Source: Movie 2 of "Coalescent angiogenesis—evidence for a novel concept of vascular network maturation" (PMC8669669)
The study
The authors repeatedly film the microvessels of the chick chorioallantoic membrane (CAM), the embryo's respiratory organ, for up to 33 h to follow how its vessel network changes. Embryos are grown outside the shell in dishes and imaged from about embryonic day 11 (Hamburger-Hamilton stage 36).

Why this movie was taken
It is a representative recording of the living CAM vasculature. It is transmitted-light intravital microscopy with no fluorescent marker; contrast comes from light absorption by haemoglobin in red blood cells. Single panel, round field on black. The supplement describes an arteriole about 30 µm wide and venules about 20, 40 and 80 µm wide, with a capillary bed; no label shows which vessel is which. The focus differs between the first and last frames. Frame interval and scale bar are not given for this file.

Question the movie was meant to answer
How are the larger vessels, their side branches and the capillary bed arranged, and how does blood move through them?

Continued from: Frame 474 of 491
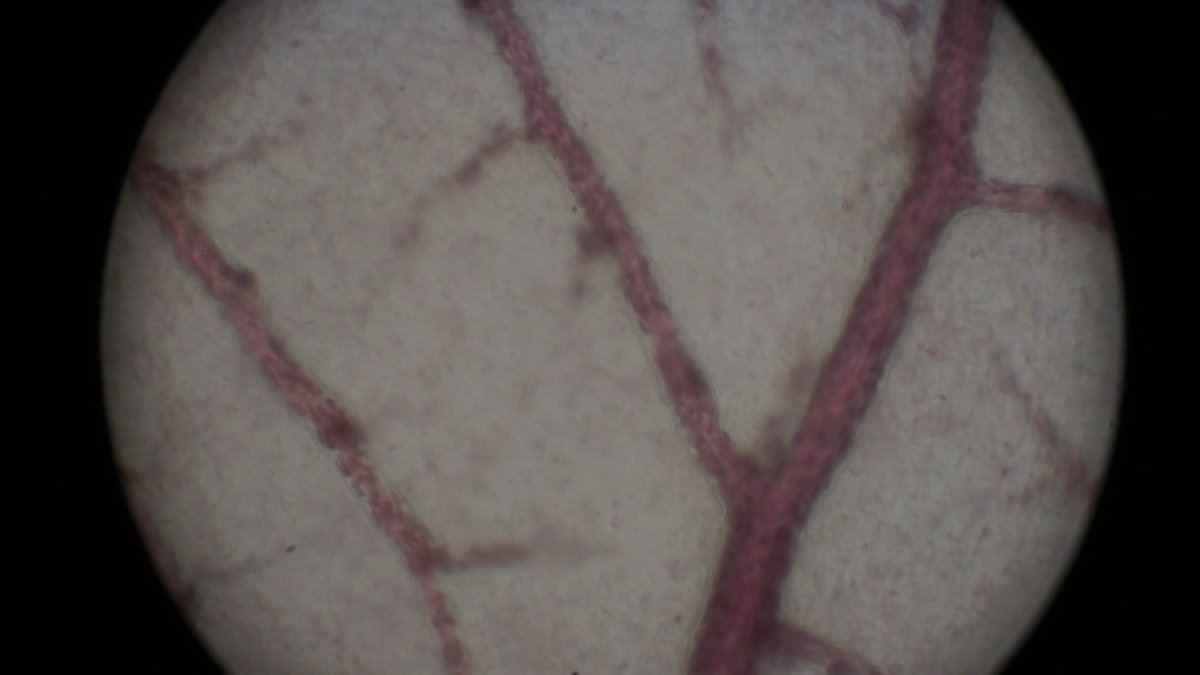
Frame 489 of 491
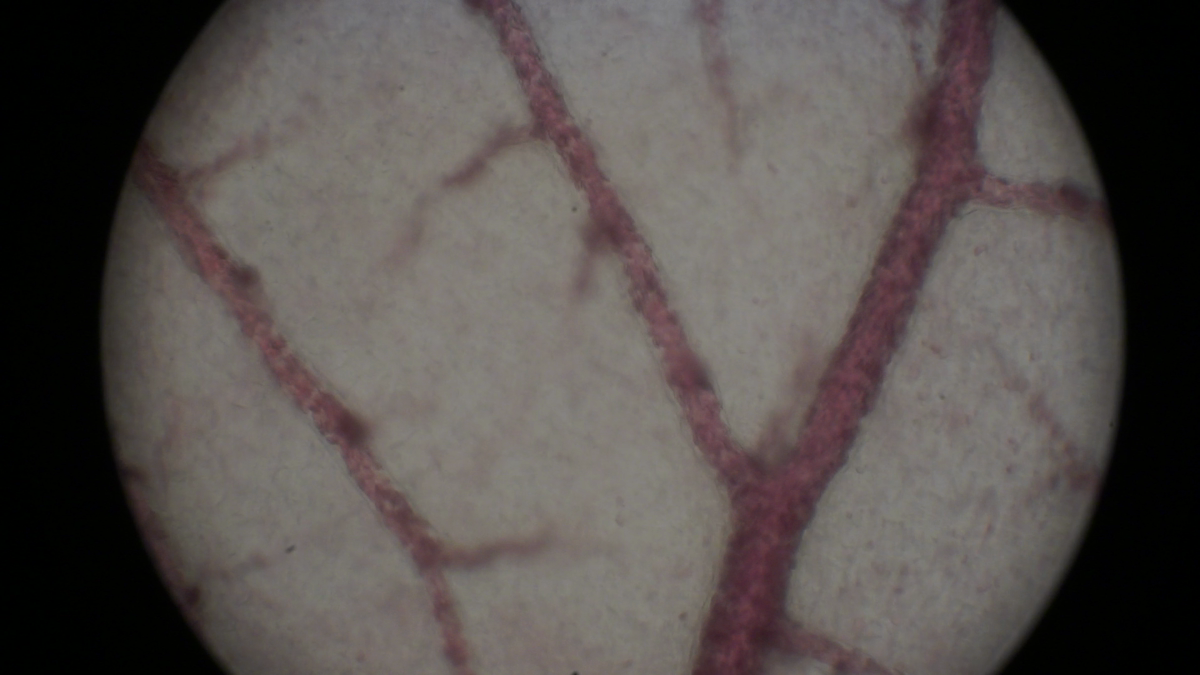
Arterial flow subsides to its slow phase and begins to rise again, with erythrocytes still passing outward through the Y and inward to the separate vessel along the same routes. The right arm regains its cell texture and scalloped edge as its blood slows, so the smooth, streaked look marked the fast phase of the pulse. In the left arm, pale flecks appear beyond the lower dense spot as well as before it, while the spot stays put. Flecks carried along with the flow would reach both stretches, so passing variation in cell packing is enough to explain them.

The row below the left arm is again linked by a thin, hazy stream from its root to its far stretch, and the short branch from the cluster on that arm is more continuous. The right arm's lateral branch, which also carries cells outward, pales near its root but keeps a dense spot farther out. This again favours uneven cell delivery over a tree-wide flow change.

Focus remains near trunk level, so capillary filling is hard to judge. No remodelling or calibre change is visible.

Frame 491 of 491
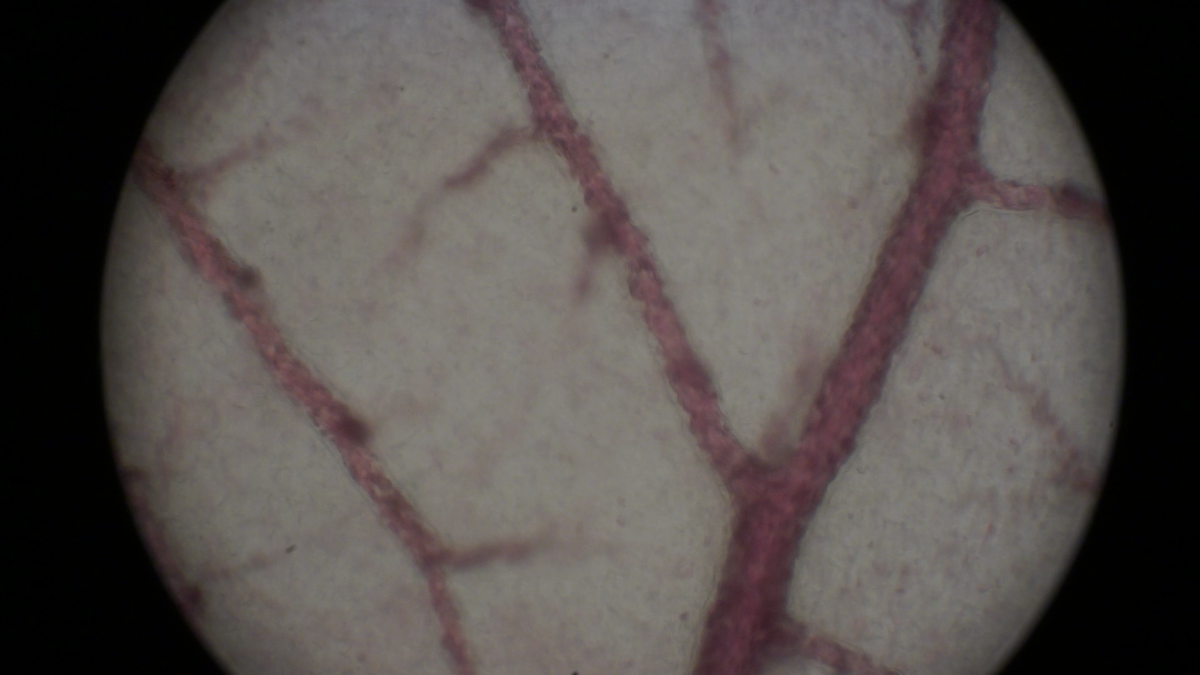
Another arterial pulse is starting as the recording closes, and nothing in the network's layout changes. Over these last frames flow in the Y speeds up: the packing pattern inside the arms is replaced, scalloped clumps along the left arm rearrange between its two dense spots, and the right arm shifts from coarse cell texture towards lengthwise streaks. Arterial cells here move about a cell length or more from one frame to the next, so single cells are hard to follow, but the pattern still shifts away from the junction.

The separate vessel's column is slimmer on the side of its side branch that blood reaches first, with pale flecks. It widens after taking in that branch, as a collecting vessel should, so constriction is not needed. The dense spots, crotch vessel and side-branch roots keep their places.

Overall, the movie supports a stable, layered bed. A pulsing arterial tree splits at the Y and feeds the plexus through short risers, and the separate vessel and the fine vessels collect the blood with a weaker pulse. Cell delivery to individual branches stays uneven throughout.

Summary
The chorioallantoic membrane exchanges gas by spreading blood from larger vessels through a thin capillary plexus; haemoglobin makes the red cells visible. Frame interval is unknown, so times are frame numbers. Throughout frames 1–491 the vessels keep their courses, with no growth, pruning or convincing calibre change, and flow keeps one direction. Red cells run from the widest vessel through the Y into both arms and out along their branches, so the Y is a split that feeds the plexus. The separate vessel and the fine vessels between and beyond the arms carry cells out of the plexus, so they collect.

Flow in the Y pulses about every 22 frames, rising faster than it falls, probably with the heartbeat. The collecting vessels swing less and peak 4–5 frames later.

Small branches gain and lose cells independently, mostly within 4–9 frames. The root of the row below the left arm is filled at 297, sparse at 302–309 and refilled by 315. The right arm's upper spot loses and regains its trail over tens of frames. Local division of red cells and plasma explains this better than closure.

Focus moves from plexus to trunk level between about 385 and 439. The trunks then resolve into erythrocytes, pale gaps show in the left arm from about 393, and capillary filling is hard to judge.

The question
The movie answers most of this. Arrangement is clear: side branches leave the trunks and fray into a broad mesh of single cells (1, 168, 315), while 439 and 491 bring the trunks into focus as the plexus blurs. Trunks and plexus lie at different depths, probably joined by short risers at the dense spots.

Blood moves from the Y's branches into the plexus and from there into the separate vessel and fine collectors. Three signs agree that the Y is arterial and the others venous: flow direction, the stronger and earlier pulse, and absorption in the Y more like less oxygenated haemoglobin. CAM arteries carry deoxygenated blood and the vein oxygenated blood (PMC4568027). The supplement lists one arteriole of about 30 µm and venules up to 80 µm, which does not obviously fit the widest vessel being arterial; the file match is uncertain and there is no scale. Playback in reverse would swap the roles, but the sharp rise and slow fall of the pulse argue against it. Absolute speed and heart rate remain unknown.

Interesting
1. The pulse weakens and lags across the plexus. A fitted swing is 27–73% of mean speed in the Y and 17–25% in the collecting vessels. The capillary sheet may smooth flow, steadying the time available for oxygen uptake. I am confident of the difference, moderately of the cause. High-speed imaging of feeder, capillaries and collector with a recorded heartbeat would test it.

2. Neighbouring branches fill out of step, and their cell content follows the pulse weakly or not detectably (before 390). Red cells and plasma probably divide unevenly at branchings, as in artificial networks (PMC6941945), making local oxygen uptake variable. Labelled plasma and red cells at fixed focus would separate this from brief narrowing.

3. Dense spots persist on feeding and collecting vessels alike. Cells leave the left arm at one and converge onto another on the separate vessel, so they are probably risers forming fixed gateways in both directions. I am fairly confident they are fixed, moderately that they are risers. Confocal stacks with a plasma tracer could show their lumens.

